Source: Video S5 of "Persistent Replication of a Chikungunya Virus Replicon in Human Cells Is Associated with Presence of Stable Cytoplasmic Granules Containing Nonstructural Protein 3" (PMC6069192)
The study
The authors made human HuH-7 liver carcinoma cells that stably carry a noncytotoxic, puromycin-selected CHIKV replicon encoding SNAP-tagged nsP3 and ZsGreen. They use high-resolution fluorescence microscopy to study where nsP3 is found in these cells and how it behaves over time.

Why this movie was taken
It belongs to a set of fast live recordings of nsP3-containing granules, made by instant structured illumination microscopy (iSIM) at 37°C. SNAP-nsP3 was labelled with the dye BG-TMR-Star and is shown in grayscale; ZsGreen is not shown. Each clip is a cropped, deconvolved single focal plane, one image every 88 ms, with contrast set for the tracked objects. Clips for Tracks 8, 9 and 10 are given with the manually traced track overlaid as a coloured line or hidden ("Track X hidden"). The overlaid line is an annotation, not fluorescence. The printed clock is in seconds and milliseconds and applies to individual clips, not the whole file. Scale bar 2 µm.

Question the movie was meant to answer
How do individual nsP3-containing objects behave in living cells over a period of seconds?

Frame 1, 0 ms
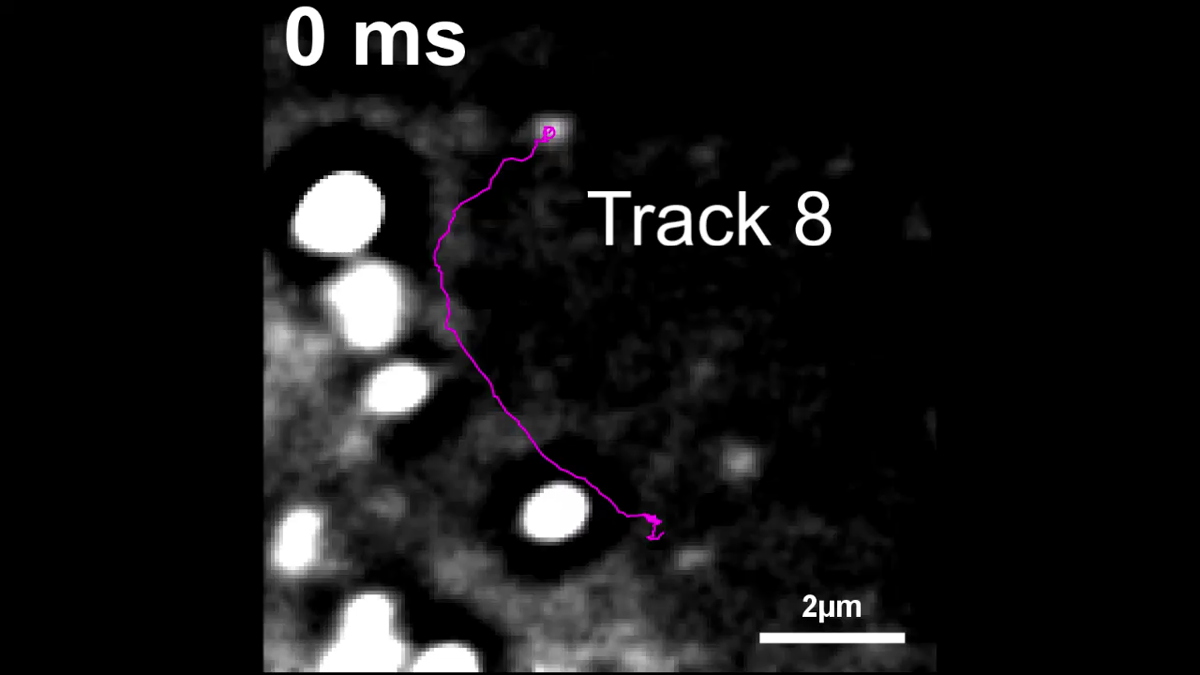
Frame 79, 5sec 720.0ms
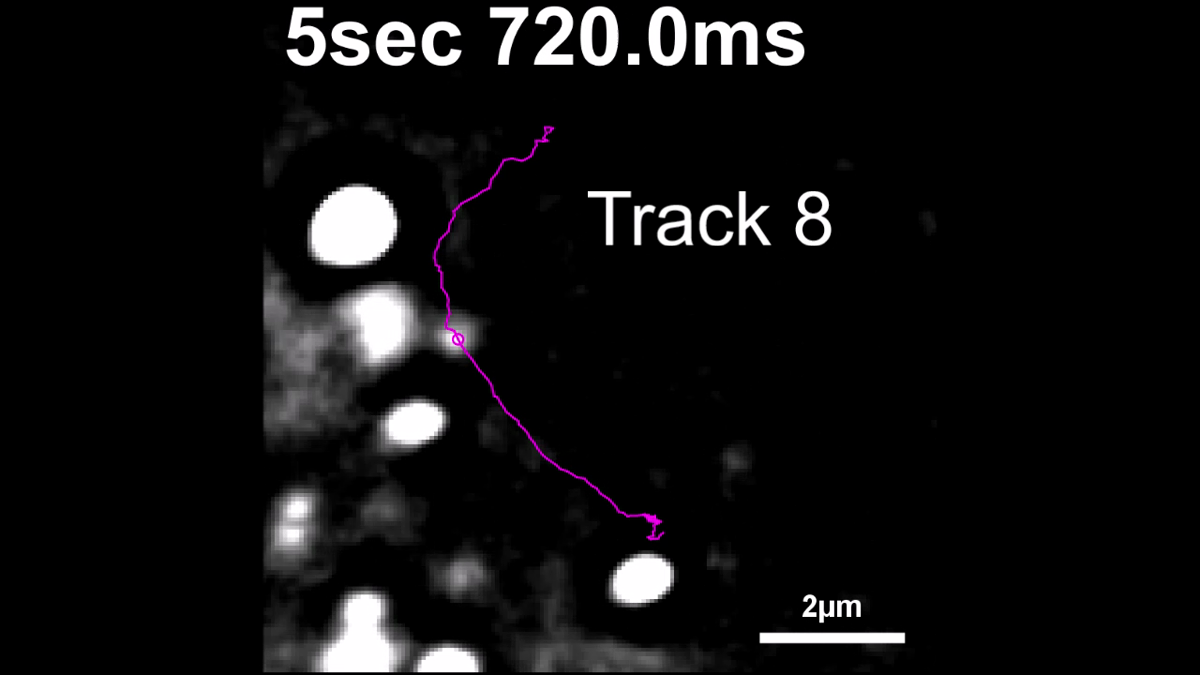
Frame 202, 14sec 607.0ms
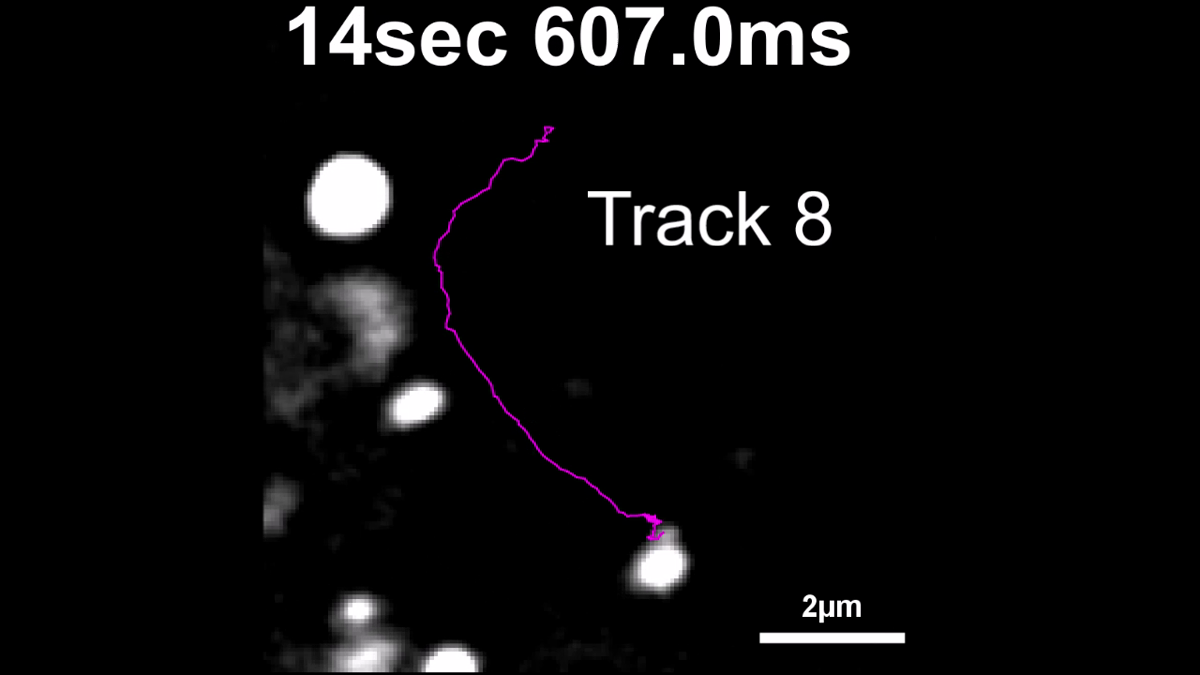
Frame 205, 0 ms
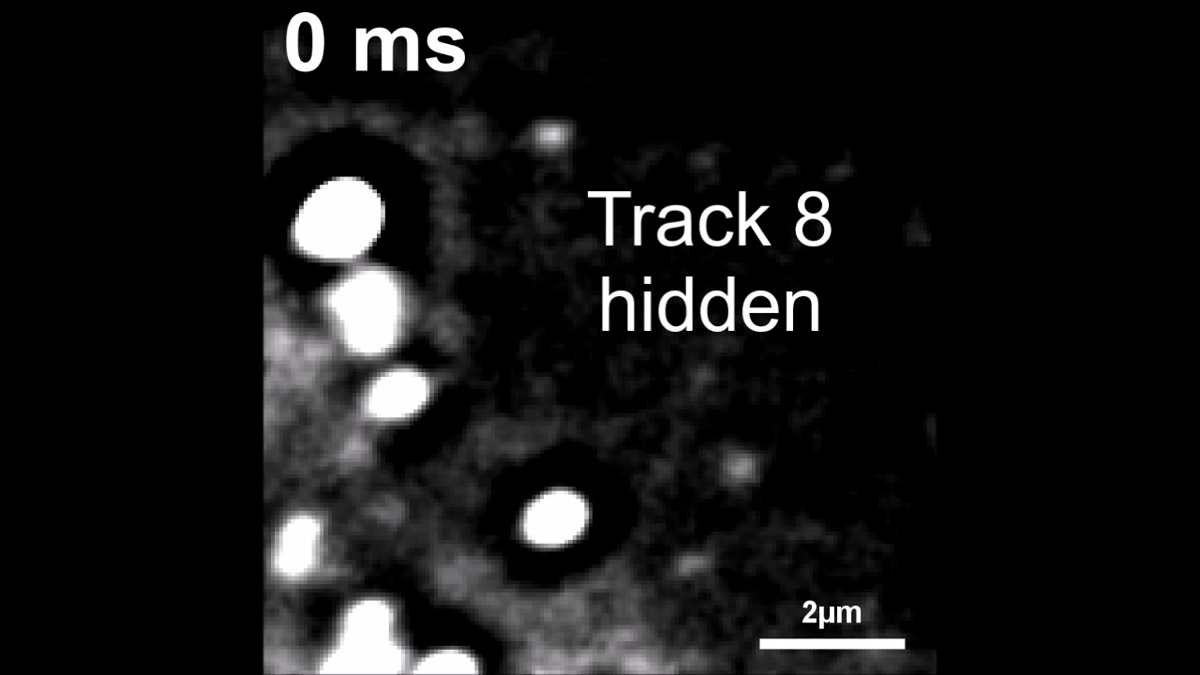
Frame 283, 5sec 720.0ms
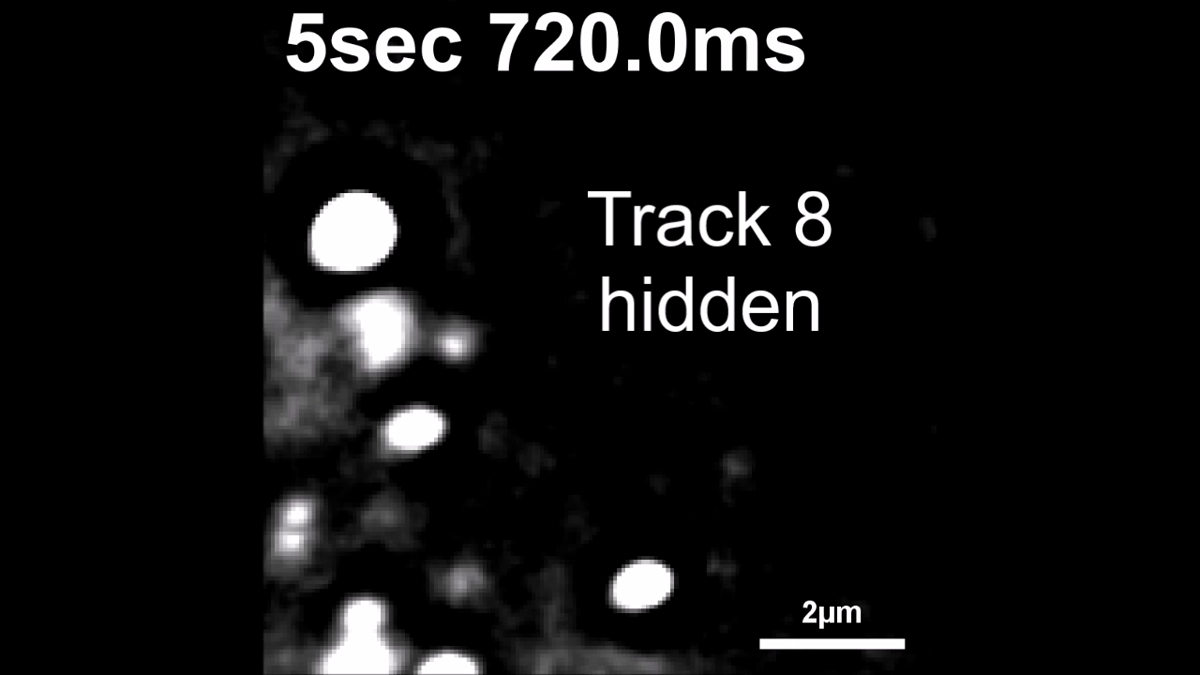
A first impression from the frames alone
Widely spaced large granules go out and come back together while closer neighbours stay still. The isolated, elongated and uppermost granules move out and then reverse at similar times, with the return at about 10-13 s mainly in one shared direction. The uppermost and isolated granules are roughly 7 µm apart, yet a punctum about 2 µm from the isolated granule and the lowest granules hardly shift. That selectivity argues against stage drift and simple flow. A shared elastic cytoskeletal or membrane network holding only some nsP3 bodies would explain it (inference).

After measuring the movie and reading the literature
Three viral granules once shift back together
In one event in one cell, three of seven measured viral protein spots, up to 7 micrometres apart, shifted the same way over the same three seconds while two others stayed put, and neither chance nor local flow is ruled out as the reason.

What cannot be tested comes first: this clip has one channel and one event, so the proposed elastic network holding only some nsP3 granules has no direct test here, and several measurements go against it.

What is seen is a joint return. Of seven measured objects in the Track 8 clip, three large granules, top, elongated and isolated, move up by 0.34, 0.49 and 0.60 um between 10.2 and 13.2 s. A distant punctum and the low granule move 0.01-0.07 um. All three begin at 9.7-10.4 s and end at 12.4-13.0 s, and the outer two are 7.0 um apart. Two still spots exclude stage drift.

The rest fails or weakens. The outward phase is not shared: the isolated granule moves about 1 um in the first 3 s while the other two move at most 0.2 um, and turning points are 7.0, 7.9 and 10.1 s. Before 9.5 s the isolated granule is uncorrelated with either partner (-0.12, -0.29); afterwards only one of three pairs passes p 0.05. The joint-return permutation gives p 0.024, before allowing for choosing granules and event by eye. The elongated granule also correlates weakly with the near-static low one (p 0.011), a neighbour rises later, and a small punctum travels about 2 um up. The isolated granule does not return near its start, so elasticity is not shown.

Other movies give limited support. In S2, 48 granules in one cell show weak short-range correlation (0.11 within 3 um, 0.07 at 3-7 um, none beyond 12 um), but among the most mobile it is 0.05 at 3-7 um (p 0.20) and 0.13 at 7-12 um. In S4, 2 of 15 pairs pass. In the other regions of the same cell, 0 of 24 pairs with these granules pass, while 2 of 15 unrelated distant pairs do, a warning about the test. One granule in the Track 9 region also rises about 0.2 um near 10-12 s on the plot, which leaves local flow or deformation open.

I favour ordinary locally correlated cytoplasmic motion, about 50%, over chance, about 33%, and flow or deformation, about 15%. The nearest opened paper shows mitochondria and microtubules moving together. In the source, Fig 6 and the passages read describe single-object tracks, not granule pairs. What is left as new is small: one joint shift of three nsP3 granules, cause unknown. Full unsaturated fields with filament and ER markers would decide it.

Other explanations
1. Chance overlap of independent motions, about 33%. For: one event, granules picked by eye, permutation p 0.024 before that selection, uncorrelated earlier, and unrelated distant pairs also pass p 0.02 in 2 of 15 cases. Against: onset 9.7-10.4 s and end 12.4-13.0 s, all upward.
2. Local deformation or spatially varying flow, about 15%. For: a small punctum also goes up; on the plotted track, the centre granule in the Track 9 region also rises about 0.2 um at about 10-12 s (read from the plot; same clock inferred). Against: punctum and low granule stay still; the centre granule does not correlate with the three over the clip (0.10, 0.04, -0.34). Two still references do not exclude a varying flow.
3. Stage drift, focus or display artefact, about 2%. Against: still spots in the same frame; symmetric shrinkage of saturated discs (isolated 2523 to 1325 px) would not move three centroids one way. For a part only: the lowest granule's early shift is a threshold artefact of merged spots.

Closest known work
Nearest opened: PMC10008531 (passages). Mitochondria and neighbouring microtubules move laterally together, and microtubules transmit jitter to organelles. Same: organelles moved by their surroundings. Different: filaments were imaged and perturbed, in Xenopus melanocytes; no distant-pair test in the passages read. Left as new: only that nsP3 granules can shift together, in one event, without known cause.
PMC6125338 (passages): vesicle fluctuations depend on myosin-II; single-particle measures.
PMC13015778 (one reference-list passage; abstract): organelle co-migration with moving microtubules.
PMC2481308 (Kulic 2008; could not be opened; title): microtubule movement in organelle transport; a lead, unchecked.
PMC10088059 (abstract only): ER contacts regulate membraneless organelles.
PMC6069192, source (opened): single-object tracks in the parts read; cites SFV nsP3 vesicle motion as blebbistatin- and nocodazole-sensitive.

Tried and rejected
Stage drift: rejected by two still spots. Shrinking saturated discs as cause of the return: rejected, though threshold merging explains the lowest granule's early shift. Whole-clip correlation as proof of coupling: rejected, as it is absent before 9.5 s for both isolated-granule pairs. Shared outward movement: rejected. Coupling to the other regions: not found in 24 pairs (shared clock inferred). First S2 analysis discarded: it tracked scale-bar lettering; redone in a check, where the null tests use at most 60 pairs per bin and common-mode subtraction may push distant pairs slightly negative. Shift tests use short smoothed series, are uncorrected for many pairs and cannot go below about p 0.01. Could not run: a systematic search for joint reversals, S6, unsaturated full field for this cell.

